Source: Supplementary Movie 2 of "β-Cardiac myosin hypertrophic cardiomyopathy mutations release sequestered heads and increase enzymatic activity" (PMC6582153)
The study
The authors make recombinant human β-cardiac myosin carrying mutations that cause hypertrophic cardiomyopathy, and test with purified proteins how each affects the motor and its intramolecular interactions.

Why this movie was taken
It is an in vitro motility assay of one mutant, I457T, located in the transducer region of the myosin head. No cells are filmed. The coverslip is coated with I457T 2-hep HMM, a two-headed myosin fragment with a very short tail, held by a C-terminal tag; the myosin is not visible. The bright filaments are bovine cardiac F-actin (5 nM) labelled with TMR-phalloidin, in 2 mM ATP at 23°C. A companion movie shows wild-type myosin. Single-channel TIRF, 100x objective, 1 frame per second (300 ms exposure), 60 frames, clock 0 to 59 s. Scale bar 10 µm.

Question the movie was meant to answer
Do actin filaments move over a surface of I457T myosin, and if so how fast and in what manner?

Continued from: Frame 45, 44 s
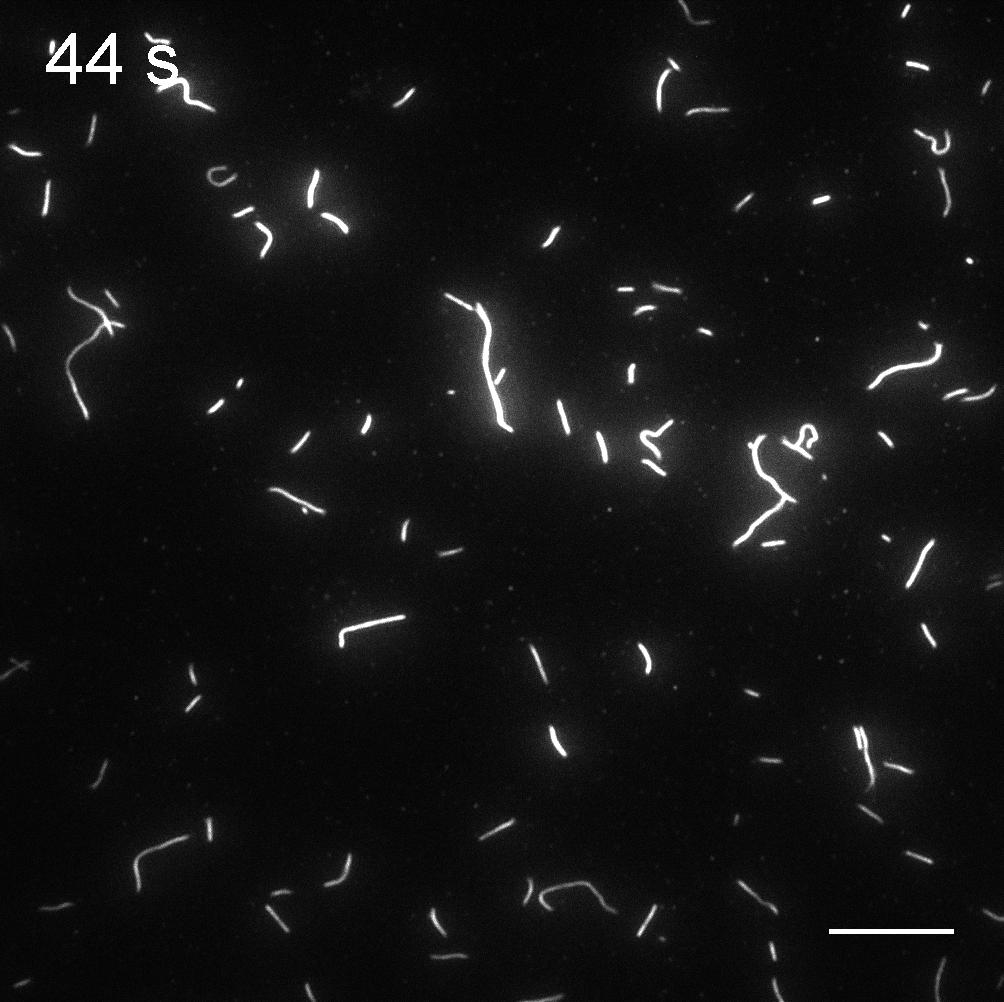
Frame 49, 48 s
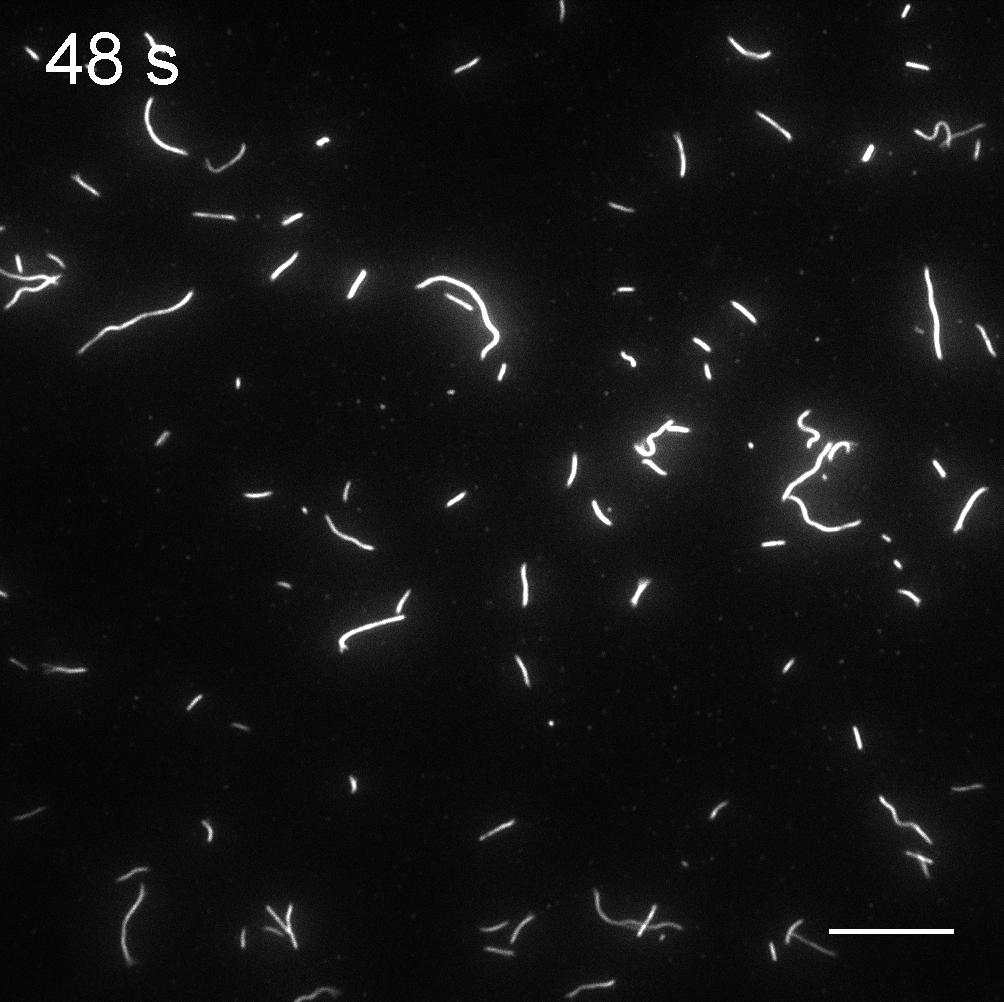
I457T heads still drive unpinned filaments at about 1.3–1.6 µm/s. The two converging filaments right of centre neither join nor stop: they form an X at 45 s, then slide across each other at about 1.2–1.8 µm/s until only their rears touch. The long central filament meanwhile arches onto a new heading, its front covering about 6 µm in 4 s, and the looped filament below centre, now clear of its bend, runs over a short stuck one without slowing.

The freed left-hand filament glides away from its old hold at about 1.3 µm/s, close to the population's pace, while the small spot stays where its tip had been. Its actin and the heads that push it are therefore still fully functional after more than 40 s of strain; the obstacle was local.

Both hooked filaments right of centre keep refolding about one end; the straight piece at the right-hand one was a mobile neighbour, which moves off and then curls. The L-shaped filament's corner rounds slightly while its long arm stays put, so its attachment there is probably looser.

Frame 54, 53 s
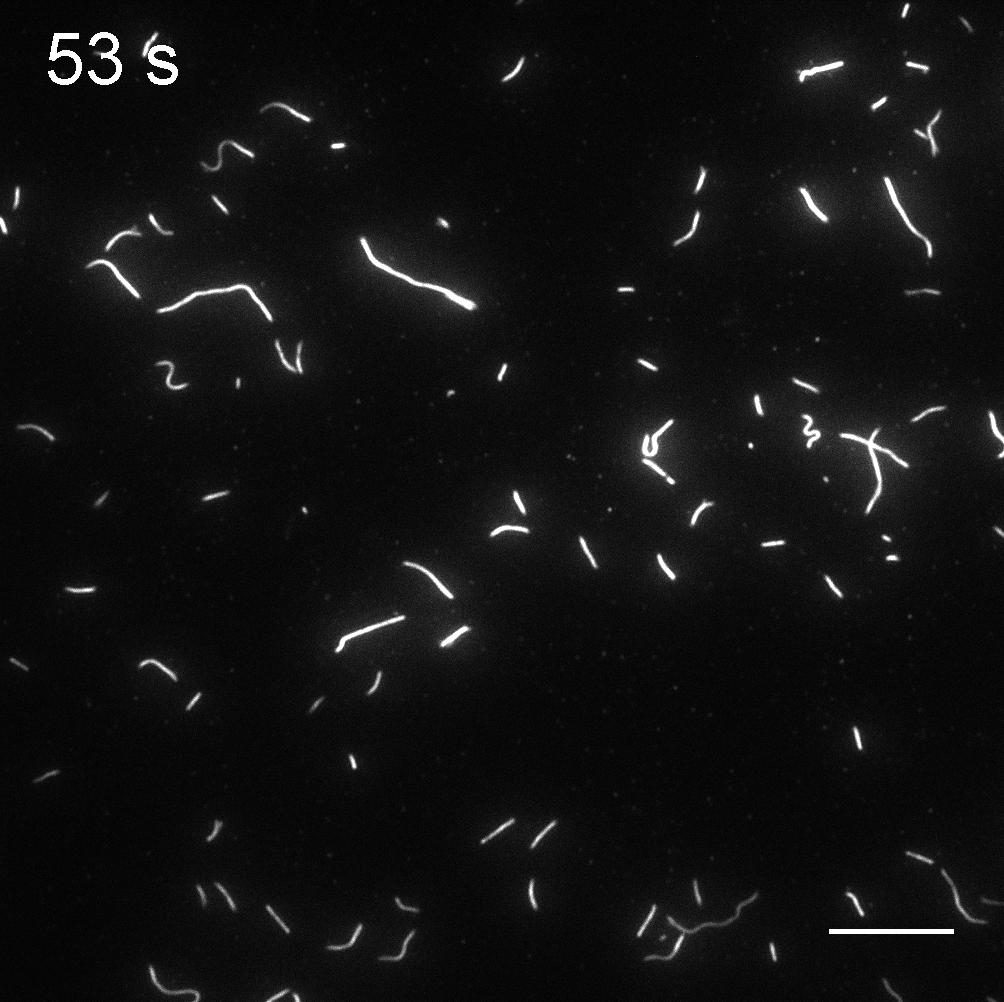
I457T heads still drive unpinned filaments at about 1.3–1.5 µm/s; the long straight filament at right is among the fastest, covering nearly 8 µm in 5 s. Right of centre, the two filaments that had just crossed separate, but one follows a continuous U-turn at about 1.4–1.9 µm/s and crosses its partner again by 53 s. Polarity sets which end leads; heading is probably free to wander as the tip finds each next head. A short filament there seemed to extend its neighbour until 50 s, then parts from it. Its hook was already visible beside the neighbour at 48 s, so overlap is likelier than severing.

The long central filament pulls nearly straight, with its front slowing briefly around 51 s. A short mobile filament crosses the immobile L-shaped one without stopping. Below the long left-hand filament, a new filament about 4.5 µm long appears by 52 s where only a faint blur lay a second earlier, and folds into an S, probably captured from solution. Both hooked filaments right of centre remain pinned.

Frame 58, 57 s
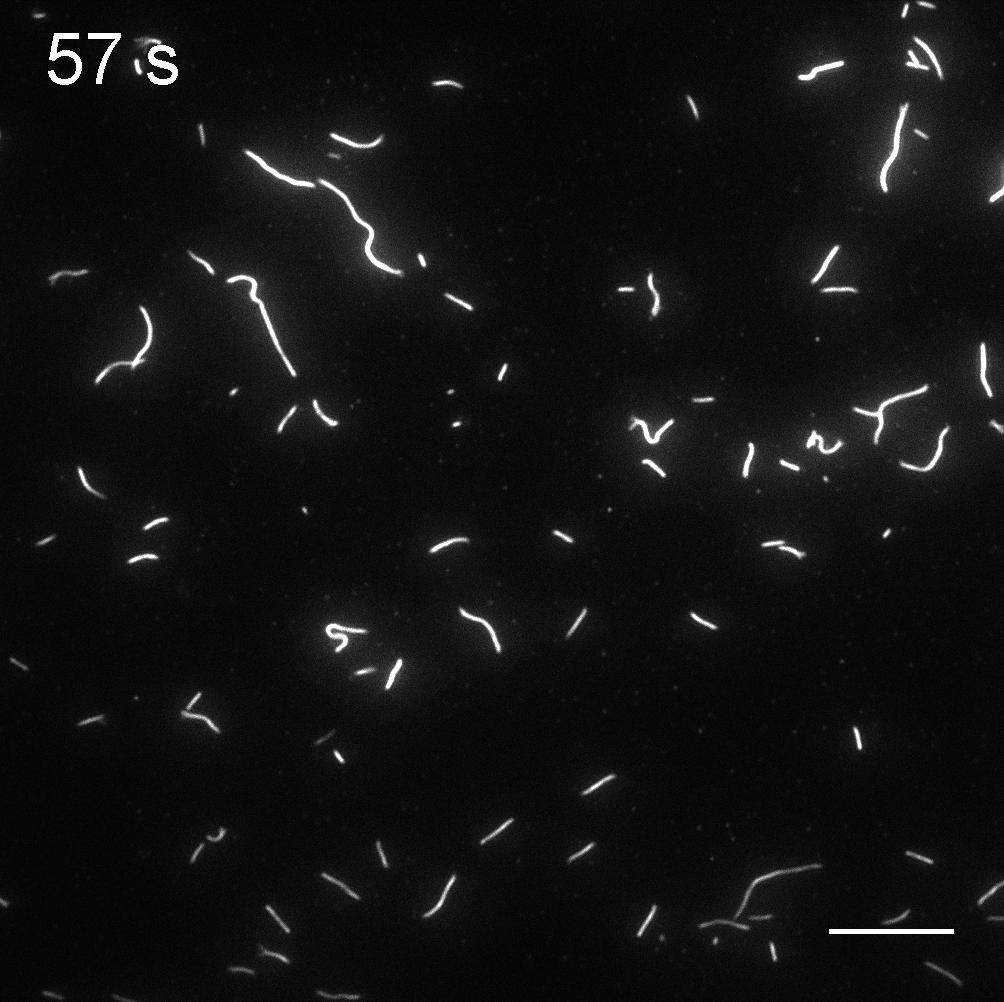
I457T heads still drive unpinned filaments at about 1.2–1.6 µm/s, so nearly a minute of cycling has not exhausted them. The new event is a partial release: the long-immobile L-shaped filament below and left of centre keeps its outline until 55 s, then its right end advances at roughly 1.5 µm/s toward its left end, which stays in place, and the body folds into a coil. The short piece that joined it at 26 s leaves its old place and moves with it, the whole still about 6.2 µm long, which supports a true end-to-end joining. The hold on that piece gave way, so active heads now push the freed length against the remaining hold.

The S-shaped filament that recently appeared at left straightens by 55 s and glides off at about 1.5 µm/s, as expected if captured from solution by working heads. The crossed pair right of centre separates again, one member rounding another U-turn. The long central filament slides off a short filament that has been immobile since the start, so they were only overlapping. Both hooked filaments remain pinned.

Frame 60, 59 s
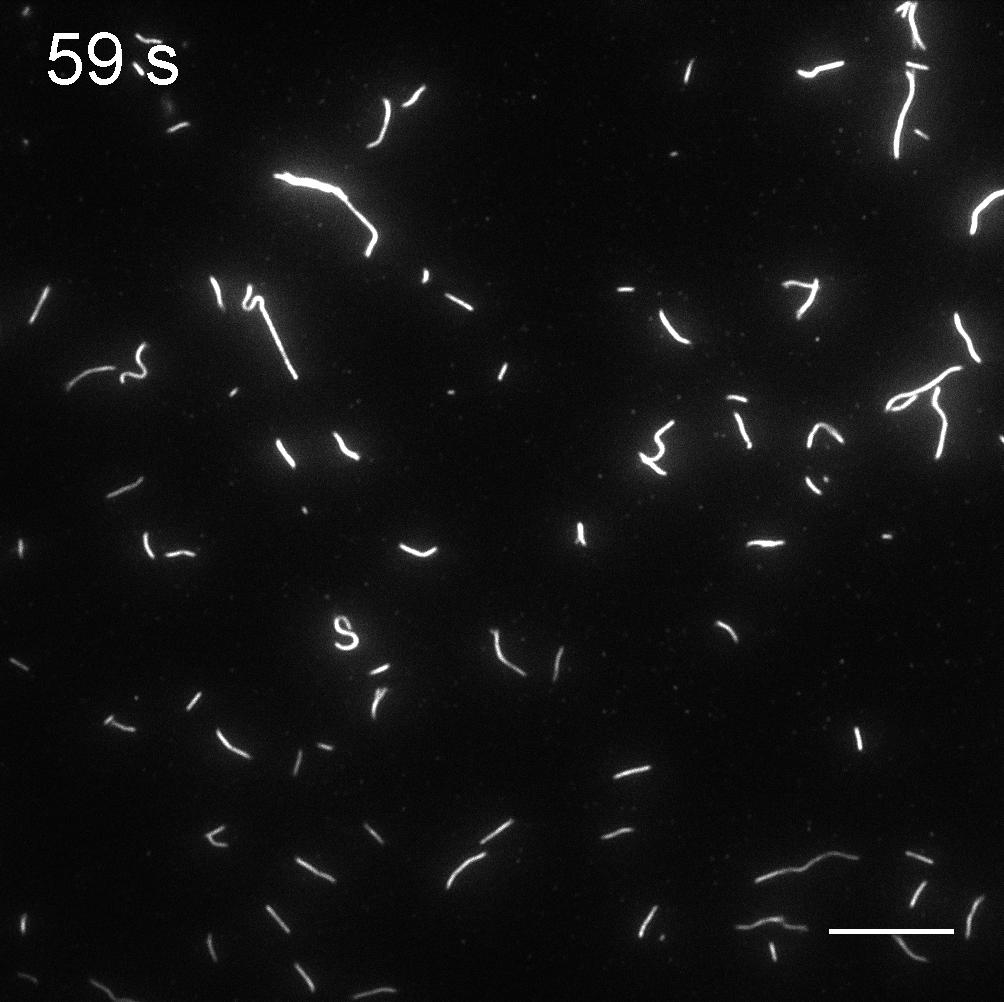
I457T heads end the minute still driving unpinned filaments at about 1.2–1.5 µm/s. Two long filaments at upper left run alongside each other in opposite directions at about 1.6 µm/s, their overlap brightening by 59 s, and two shorter ones right of centre cross in an X and slide on, again following their own polarities.

The partly released L-shaped filament winds fully into a coil, then an S, so its freed length is still pushed against a remaining hold. The long left-hand filament crumples at its upper end while its lower end creeps only about 0.4 µm, probably because part of its length is held. The small hooked filament springs open to an arch about one fixed foot.

So I457T supports fast, sustained, polarity-directed sliding, interrupted by local holds, and it outruns wild type, which moves actin at about 0.5 µm/s in the companion movie. The movie cannot separate a longer stroke from faster detachment, nor report force under load; kinetic and load measurements on both proteins would be needed.

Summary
I457T myosin is fixed to the glass by its C-terminal tag while its heads cycle on actin with 2 mM ATP. Strokes push each filament along its own axis, so its rear follows the path of its front. Sliding is evident by 2 s and continues to 59 s, mostly at 1.2–1.5 µm/s and without decline (interval medians 1.3–1.4 µm/s throughout). Neighbours travel in different, sometimes opposite, directions, as expected if polarity sets which end leads. Crossing filaments usually pass over each other and separate.

Local holds interrupt this. When a front is held, heads behind keep pushing and the actin buckles. Some holds release within seconds (zigzag at 8–10 s), others after about 10 s (straight upper-right filament, 17–26 s), 30 s (central filament, 9–39 s) or over 40 s (left-hand hooked filament, freed at 42–44 s). Two hooked filaments caught mid-run stay pinned to the end, and several short filaments never move. A filament caught at about 11 s joins an immobile short one at 26 s as the L-shaped filament, stays still, then partly frees itself after 55 s and coils up. Non-cycling heads or surface adhesion are the likely causes of lasting holds. Filaments appear abruptly at 35, 43 and 52 s, probably captured from solution.

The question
Yes, I457T myosin moves actin. The movie answers this clearly: 0–2 s establishes sliding, and later intervals through 57–59 s show that it lasts. Tracked directional filaments have a median of 1.36 µm/s (214 tracks), the fastest about 1.6–1.7, and move smoothly with occasional drag, stalls and buckling. The companion wild-type movie, measured the same way, gives 0.52 µm/s (273 tracks), so here the mutant is about 2.6 times faster. That is one movie of each, so preparation and surface density could contribute; published wild-type S1 has reached 1.4 µm/s under other conditions [PMC5220080]. The cause (longer stroke or shorter attachment) and force under load are not answered.

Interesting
1. Holds range from a second or two to the whole minute, but they are not special to the mutant: about a fifth of filaments are also still in the wild-type movie, which stalls at least as often. In the I457T movie the still share rises from about one in eight to about one in five. Damaged heads or adhesion therefore explain lasting holds better than the mutation does. Confidence is moderate. Test: add blocking actin or remove ATP-insensitive heads, which raised the motile fraction in skeletal HMM assays [PMC6494787], for both proteins.

2. Filaments of 1.2–1.8 µm move as fast as those of 2.5–4 µm (1.35 and 1.38 µm/s), whereas those below 1.2 µm are slower (about 1.1), suggesting few heads suffice at this surface density. Confidence is moderate. Test: track speed against length while titrating myosin density.

3. The L-shaped filament is about 6.3 µm long, the sum of the 4.8 and 1.7 µm filaments present before 26 s, and after 55 s it moves as one. This looks like end-to-end annealing, with the motors bringing the ends together. Confidence is fairly high for the joining, lower for annealing over overlapping tips. Test: image faster with two-colour actin. The same label would show whether the spot left by the hooked filament at 44 s is a broken tip or a separate fragment.

